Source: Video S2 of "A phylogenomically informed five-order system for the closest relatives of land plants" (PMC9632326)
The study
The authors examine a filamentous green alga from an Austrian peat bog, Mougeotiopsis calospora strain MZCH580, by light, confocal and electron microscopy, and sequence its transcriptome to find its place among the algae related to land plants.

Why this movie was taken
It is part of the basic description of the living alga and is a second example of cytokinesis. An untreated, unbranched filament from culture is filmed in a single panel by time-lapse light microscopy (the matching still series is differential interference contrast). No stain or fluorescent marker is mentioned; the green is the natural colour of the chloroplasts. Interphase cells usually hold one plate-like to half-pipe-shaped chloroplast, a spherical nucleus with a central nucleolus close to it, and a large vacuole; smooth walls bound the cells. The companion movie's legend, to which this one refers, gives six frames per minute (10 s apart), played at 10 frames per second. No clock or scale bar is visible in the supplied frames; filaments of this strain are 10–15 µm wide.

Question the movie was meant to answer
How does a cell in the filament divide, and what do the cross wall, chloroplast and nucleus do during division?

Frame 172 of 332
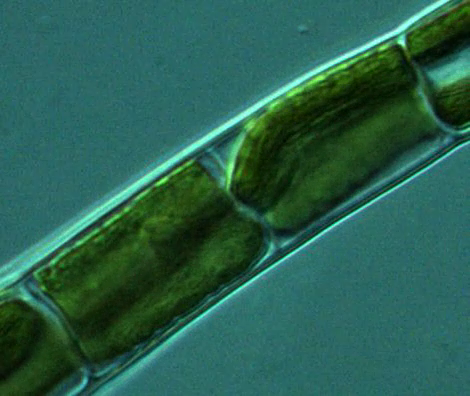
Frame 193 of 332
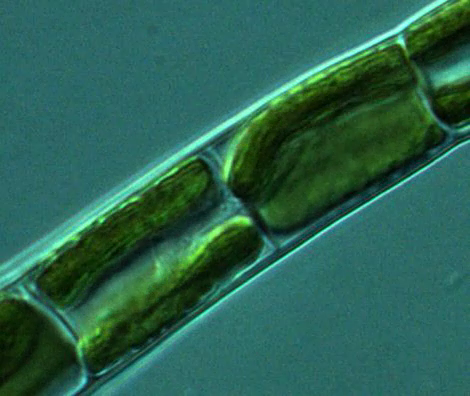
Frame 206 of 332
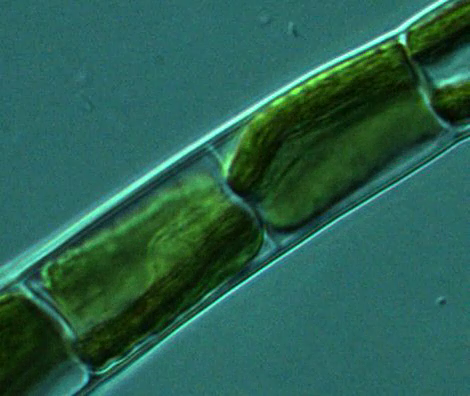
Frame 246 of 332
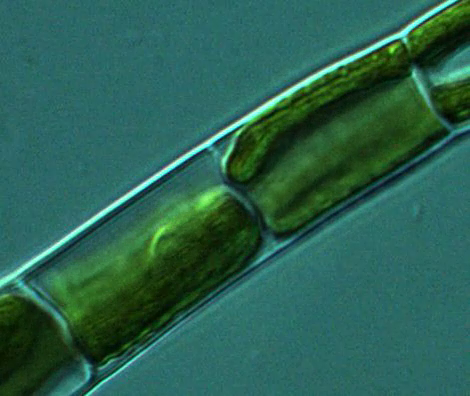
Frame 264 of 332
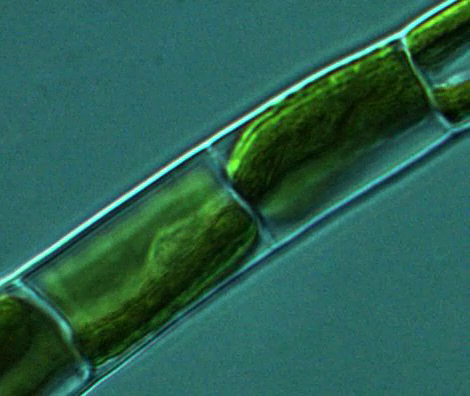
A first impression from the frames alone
The rocking narrows, and each daughter plastid settles toward the opposite side wall from its sister. Seen: earlier, each plastid's dense layer visits both side walls (upper plastid on the lower wall at frames 142-153; lower plastid on the upper wall at frames 94 and 123-142). In the sampled frames from about 171 the upper plastid's dense layer stays on the upper-wall side, and from about 206 the lower plastid's stays on the lower-wall side. Both still widen and narrow but no longer make full crossings. The notes describe independent rocking but not this loss of range or the opposed resting sides. Inference: after division, each plastid may settle into a biased position complementary to its sister's, perhaps because their rounded ends compete for space at the septum.

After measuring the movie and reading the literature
Sister chloroplasts end division on opposite cell sides
In both filmed divisions of this alga (2 of 2) the two daughter chloroplasts stopped crossing the cell and ended toward opposite side walls while still rocking, but two cases fit chance, still pictures include same-side pairs, and the claimed narrowing of the rocking was clear in only 1 of 4 daughters.

Mougeotiopsis carries one half-pipe chloroplast per cell. As the new cross wall grows in, this plastid rocks around the cell's long axis and is pinched in two. The first reader proposed that the rocking then narrows and that the sisters rest against opposite side walls.

The narrowing fails as a general claim. With equal windows before and after each plastid's last crossing, the swing fell clearly in 1 of 4 daughters (ratio 0.37), slightly in 2 (0.87, 0.80) and rose in 1 (1.28). Even the narrowed plastid kept rocking strongly at mid-cell. What it lost was the full crossing, not the movement.

The opposed sides are real in 2 of 2 filmed divisions. In the main movie the upper plastid makes its last crossing at frame 159 and the lower at 198; from 207 on they are opposed in every frame, against 62% of frames 61-172. In the companion movie they are opposed throughout frames 307-408. Background drift, repeated frames and roll do not account for this. But two of two is expected one time in four by chance, and the stills speak against a rule: of three short-cell pairs that could be sisters, one is opposed and two share a side (sister status inferred).

The cause is untested. The main-movie septum bends around the two plastid ends (by eye), which shows closeness but not that the ends set each other's side. Late swings in the main movie are uncorrelated (r=0.02). Loss of coupling on severing is not general either: it appears in the main movie (0.73, then -0.34 and 0.02), but in the companion r stays at 0.47-0.76 until about frame 240 and later varies between -0.68 and 0.66.

The most likely account (about 60%) is ordinary: each daughter settles into one-sided rocking. Both undivided neighbours, of which only the ends are in view, rock throughout without full crossings, and one also loses range. This remains inference; lamp effects have no control.

The source paper already asks viewers to note the rotating chloroplasts, and the last two stills of its Figure 1F show opposed daughters without comment. The supplements add nothing on this. The nearest other paper opened, PMC4853393, reviews light-driven plastid movement in Mougeotia. What is left as new is the timed side record of two divisions. Scoring final sides in about 20 divisions, in 3D and with the lamp varied, would decide whether there is any rule.

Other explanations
1. Real tendency to oppose, by competition of rounded ends at a soft septum or inherited geometry. For: 2 of 2 filmed divisions; one opposed short pair in Figure 1A; main-movie septum bends in an S around the two ends (frames 205, 250, 288-330; slight at 215-222; by eye). Bending shows contact or closeness, not that it sets the side. Against: both sisters up in 38% of frames 61-172, though the septum was then still forming, so this is weak; uncorrelated late swings; two same-side short pairs in stills; mmc2 late r reaches +0.66. About 20%.
2. Lamp-driven orientation, as in Mougeotia. For: light turns plastids in relatives; the left neighbour's 5-95% span also falls, 0.28 to 0.14-0.17, as light could cause. Against: the beam runs along the viewing axis and cannot by itself choose opposite edges for sisters; right neighbour's span changes little until the end (0.32 early, 0.21 last). No illumination control exists. About 12%.
3. Focus, tilt or roll imitating the bias. Against: timing and opposite directions. About 5%.

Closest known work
PMC9632326 (opened; source and nearest): same movies; notes rotation and shows opposed daughters in Figure 1F. Left as new: the frame-by-frame side record, the last-crossing times, and the 2 of 2 count; no rule. PMC4853393 (opened at its Mougeotia passages): light-directed movement of a single large plastid in Mougeotia and Mesotaenium; differs in being light-directed and not about division or sisters. Seven searches showed no title or opening on sister-plastid resting sides; older algal literature is mostly outside the collection, so absence is weak evidence.

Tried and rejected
General narrowing of rocking: rejected (clear in 1 of 4 daughters; 1 of 4 widened). Moment-by-moment antiphase between sisters: not found (main late r=0.02; mmc2 late sliding r from -0.68 to 0.66). General loss of coupling on severing: not supported, mmc2 stays positively correlated to about frame 240. Hidden late crossings: none. Roll, illumination drift, repeated frames: rejected. Septum bending: seen by eye in straightened crops, not measured. Time of complete severing: not fixed, because the septum line is crossed by plastid in both movies.

